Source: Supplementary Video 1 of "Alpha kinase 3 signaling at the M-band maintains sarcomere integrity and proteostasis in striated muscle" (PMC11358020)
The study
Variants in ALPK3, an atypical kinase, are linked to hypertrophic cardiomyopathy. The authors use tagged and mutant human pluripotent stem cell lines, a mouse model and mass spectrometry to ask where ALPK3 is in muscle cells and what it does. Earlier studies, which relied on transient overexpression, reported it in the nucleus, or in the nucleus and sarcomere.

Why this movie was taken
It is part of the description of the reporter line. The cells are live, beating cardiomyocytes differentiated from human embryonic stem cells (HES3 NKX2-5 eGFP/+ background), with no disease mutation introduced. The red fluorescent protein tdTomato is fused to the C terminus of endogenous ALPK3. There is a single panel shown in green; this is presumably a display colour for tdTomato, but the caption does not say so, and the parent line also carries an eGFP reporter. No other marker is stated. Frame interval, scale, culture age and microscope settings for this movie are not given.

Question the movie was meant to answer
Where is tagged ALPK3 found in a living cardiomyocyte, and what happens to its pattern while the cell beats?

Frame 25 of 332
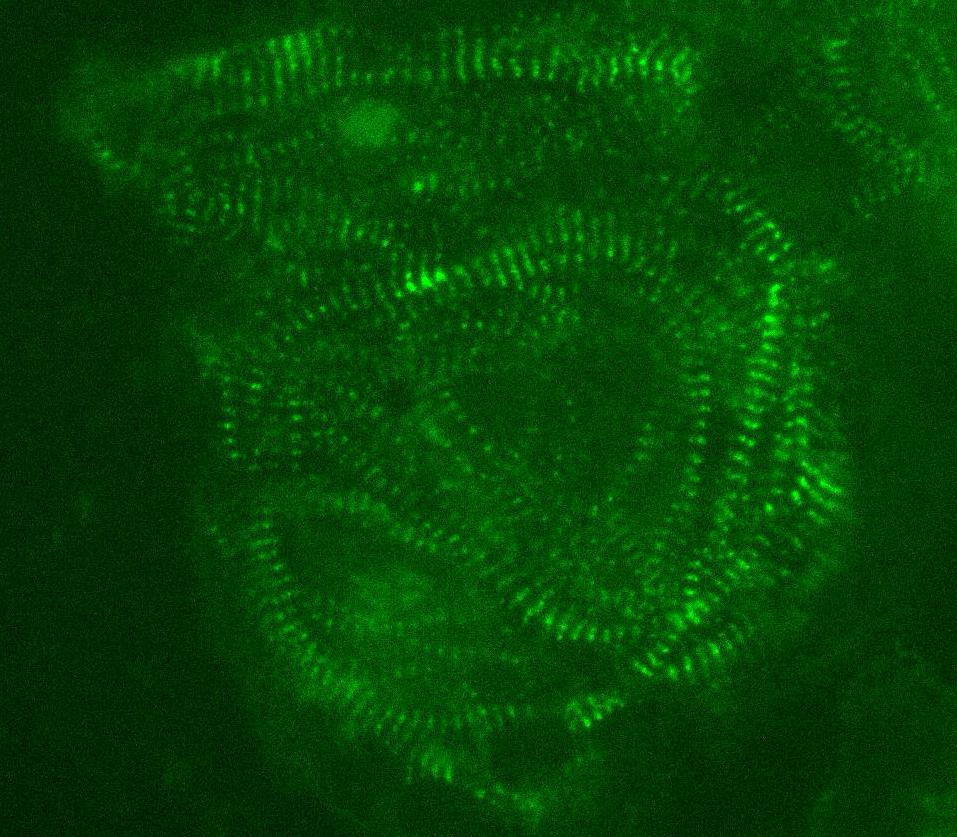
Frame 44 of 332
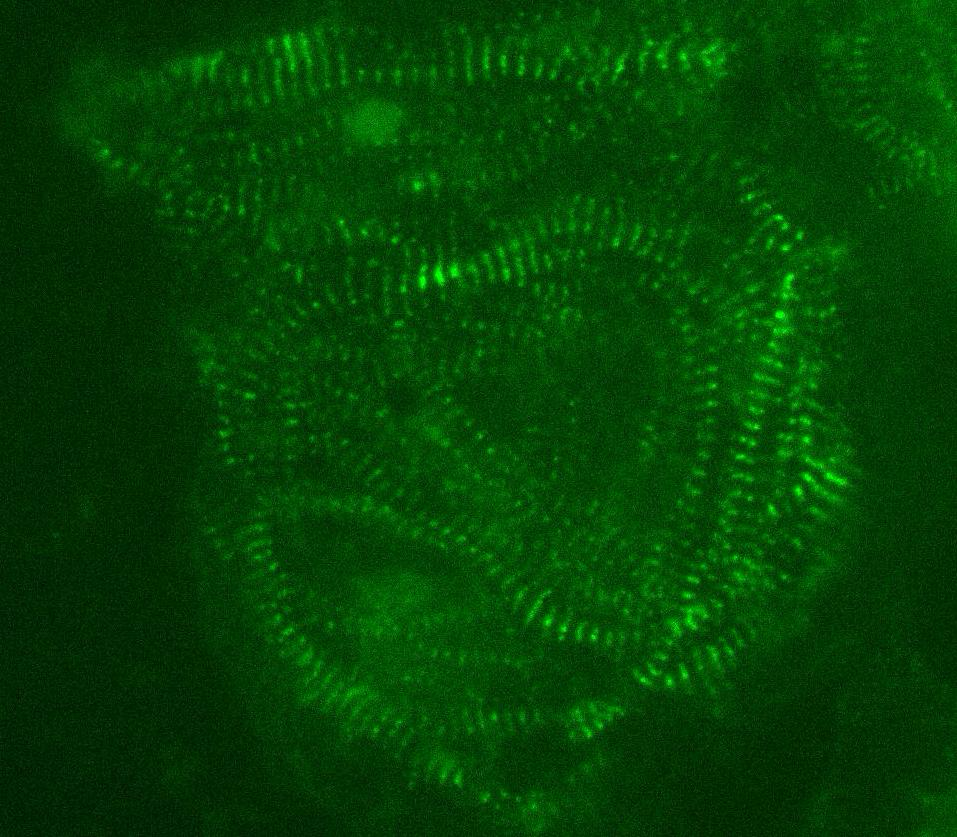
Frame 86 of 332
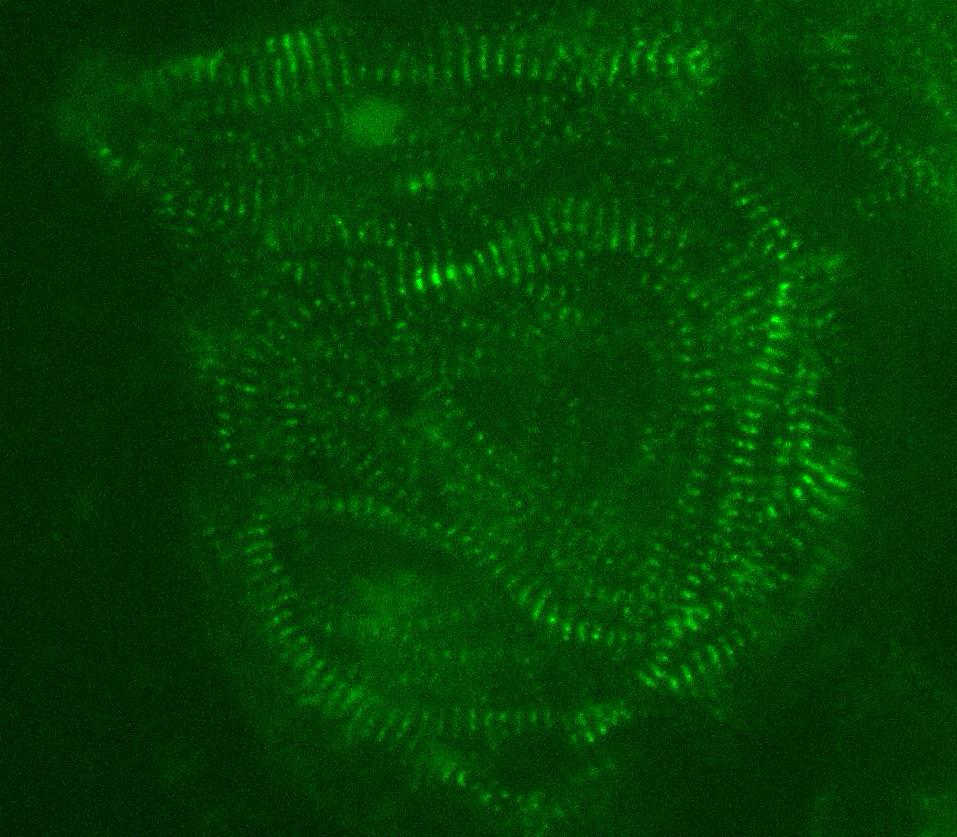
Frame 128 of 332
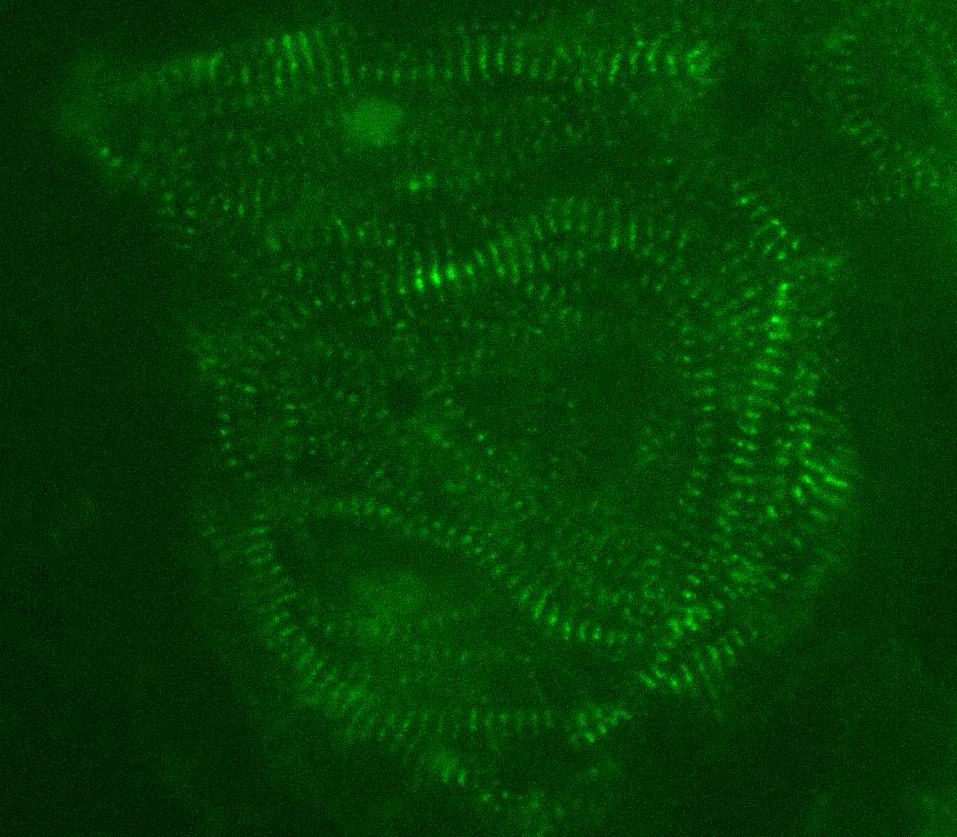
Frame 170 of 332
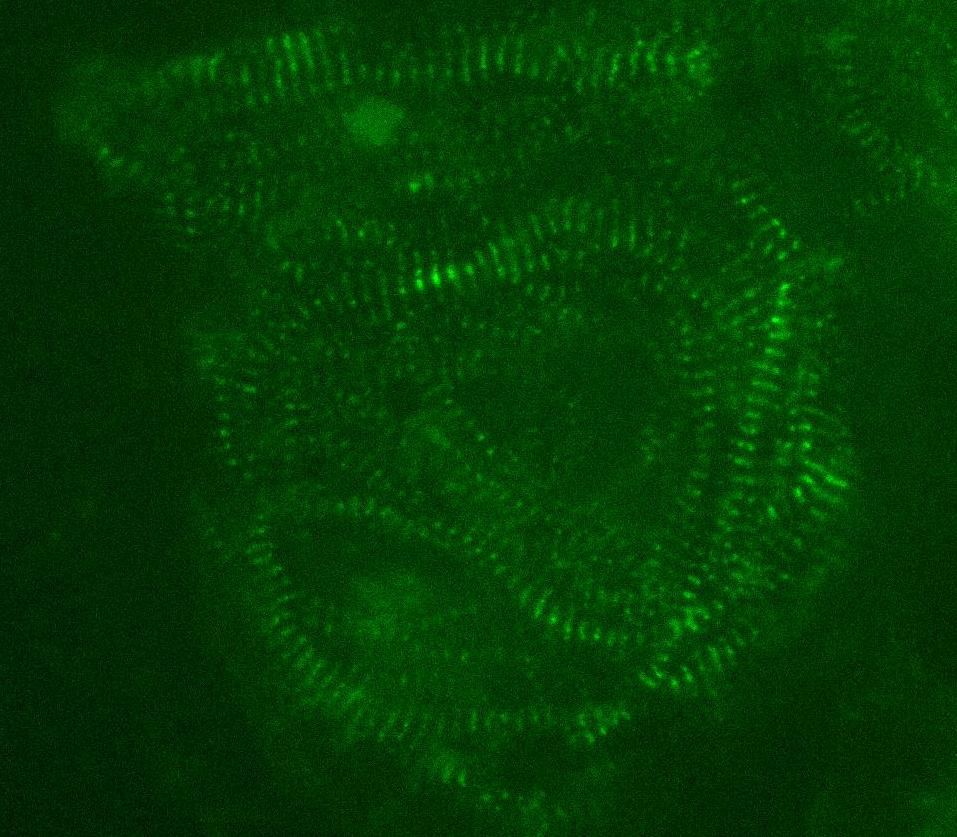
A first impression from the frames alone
Sarcomeres yield one group after another in relaxation, and the order changes between beats. Frames (tracked in the notes): in the first relaxation the middle sarcomeres stretch first, by up to a fifth, while those beside them toward the far end shorten further. In the second, a group toward the far end of the middle yields first and briefly overstretches. Known: sarcomere 'give' is described in isolated myofibrils, and random overextension in other stem-cell cardiomyocytes. Inference: which sarcomere yields is not fixed by a permanently weak site, and may depend on residual activation or recent strain. Two relaxations cannot show randomness. Tagged ALPK3 stays in single bars through these strains.

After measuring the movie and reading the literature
Which sarcomeres relax first changed between two beats
In one heart-cell myofibril, different groups of contractile units let go and overstretched first in each of the two relaxations filmed, although its contracted pattern was nearly the same both times; in at least two other myofibril bundles nearby the same units gave way in the same order both times.

What cannot be tested here comes first: the movie has two relaxations, no calcium or force signal, and no usable companion movie, so the cause of the effect stays open.

When a heart-muscle cell relaxes, its sarcomeres need not lengthen together. They are joined end to end and share tension, so one that lets go early is stretched by neighbours still pulling. I straightened the long myofibril at the edge of the upper cell and followed 19 ALPK3 bars through 332 frames. ALPK3 marks the M-band, so each gap is two half-sarcomeres about one Z-disc.

The observation is real in this one myofibril, in both relaxations filmed. In the first, the middle and right groups lengthen early (+7% and +6% at frame 22) while the two left groups shorten further, to -12% and -11%. In the second, the left groups lengthen first (+9% and +12% at frame 285) while one region right of the middle shortens to -14%. Resting scatter is under 1%. The order survives 2D centroids and separate tracking of the bars' upper and lower halves. Windows that do not depend on my grouping show the same change, the left end relatively earlier and the rest the same or later in the second beat, though not a clean reversal. The most extreme single gaps coincide with blurred or tilted bars and are set aside.

Peak contraction repeats between beats (0.90), the relaxation pattern does not (0.01). With the contracted pattern removed the correlation is -0.16; a simulated repeat scores 0.99, so the test could have found one.

The wider interpretation only partly holds. Of seven chains tested, this is the only one with a clearly changed order. Two bundles clearly repeat (0.82 and 0.93) and the arc moderately (0.55); the low rim, left rim and diagonal are weak or unreliable. Other chains in the upper cell could not settle whether it differs as a cell. Residual activation or recent strain may explain the switch, but the second contraction was deeper and a changed load is not excluded.

The source paper uses the movie only for localisation; its calcium and force figures do not follow sarcomeres. Tug-of-war, late popping and a static-to-stochastic spread are already reported in stem-cell cardiomyocytes (PMC13574337), and 'give' in isolated myofibrils. Nothing ties this to ALPK3. It is a clear new example of a known behaviour, with one modest twist, a stable contracted pattern beside a changing release order, that needs many beats to test.

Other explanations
1. Bars moving through focus or sideways (about 0.07 for the whole effect). For: a few bars lose contrast, blur or tilt (near x 414-449 in beat 1, x 467-484 in beat 2). Against: order kept with 2D centroids and separate upper and lower strips; bars move continuously. No z-stack in time, so not fully excluded.

2. Shear between parallel myofibrils of the bundle (about 0.5 as a partial factor). For: tilted and bent bars at frames 282-291. Against as whole cause: both halves of the width show the same group order.

3. Fixed weak sarcomeres. Against, in the upper-edge myofibril: -0.16. For, elsewhere: 0.82, 0.93, arc 0.55. Low rim 0.51 at best lag but 0.39 at the shared lag; left rim 0.49 but 0.11 at the shared lag; diagonal 0.08, or 0.61 after mistracked gaps were dropped afterwards.

4. Different load, or a different spatial pattern of calcium (about 0.4). For: beat 2 was more shortened. Against a plain shift in timing: the left part of the chain recovers earlier and the rest later relative to the shared lag. Cannot be tested further.

5. ALPK3 or the tag: no evidence; no untagged or mutant beating movie.

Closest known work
Nearest: PMC13574337 (opened), eLife 2026. Z-line-tagged iPSC cardiomyocytes on gels; tug-of-war, popping mostly at the end of contraction, beat-to-beat randomness, popping not confined to weak sarcomeres, and a spectrum from static to stochastic across myofibrils. Same: essentially the phenomenon and its interpretation. Left as new: an M-band marker, and a separate comparison of peak-contraction pattern (repeats) with relaxation order (does not), which I did not see in the passages read; here from only one myofibril and two beats.

PMC7932984 (opened): 'give' of a few mechanically weaker sarcomeres starts fast relaxation in isolated myofibrils. Same event, no beat-to-beat order in the passages read.

PMC10808998 (opened): rabbit psoas myofibrils; sarcomere lengths in steady states repeat over three activation cycles (R2 0.81-0.88). Agrees with the repeatable contracted state; measures steady states, not release order.

Search results only, not opened: PMC9013801, PMC13057215, PMC13542557, PMC6485312.

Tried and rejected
Duplicate frames, saturation and bleaching as causes. Single-gap extremes of +42% and -33% (bars blur or tilt). A short top-right chain (tracks jumped); the top-upper chain (4 gaps, too few). In the diagonal bundle two tracks collapsed (-100/+66%), so its correlations are unreliable. Threshold yield times for single gaps were unreliable where gaps hardly shorten. Raw arc and left-rim correlations mostly repeat the contracted pattern, so it was removed before testing. Four more chains in the upper cell were tried: two failed tracking (lengths of -100% or +163%), and two had only 5 gaps and gave 0.43 and -0.11 at best lag; so whether the change holds across that cell is unknown. 'Nearly reversed order' dropped: half-recovery times correlate at +0.15, not strongly negative. 'ALPK3 stays in single bars' does not hold strictly: bars blur near x 414-449 in beat 1 and bend in beat 2.

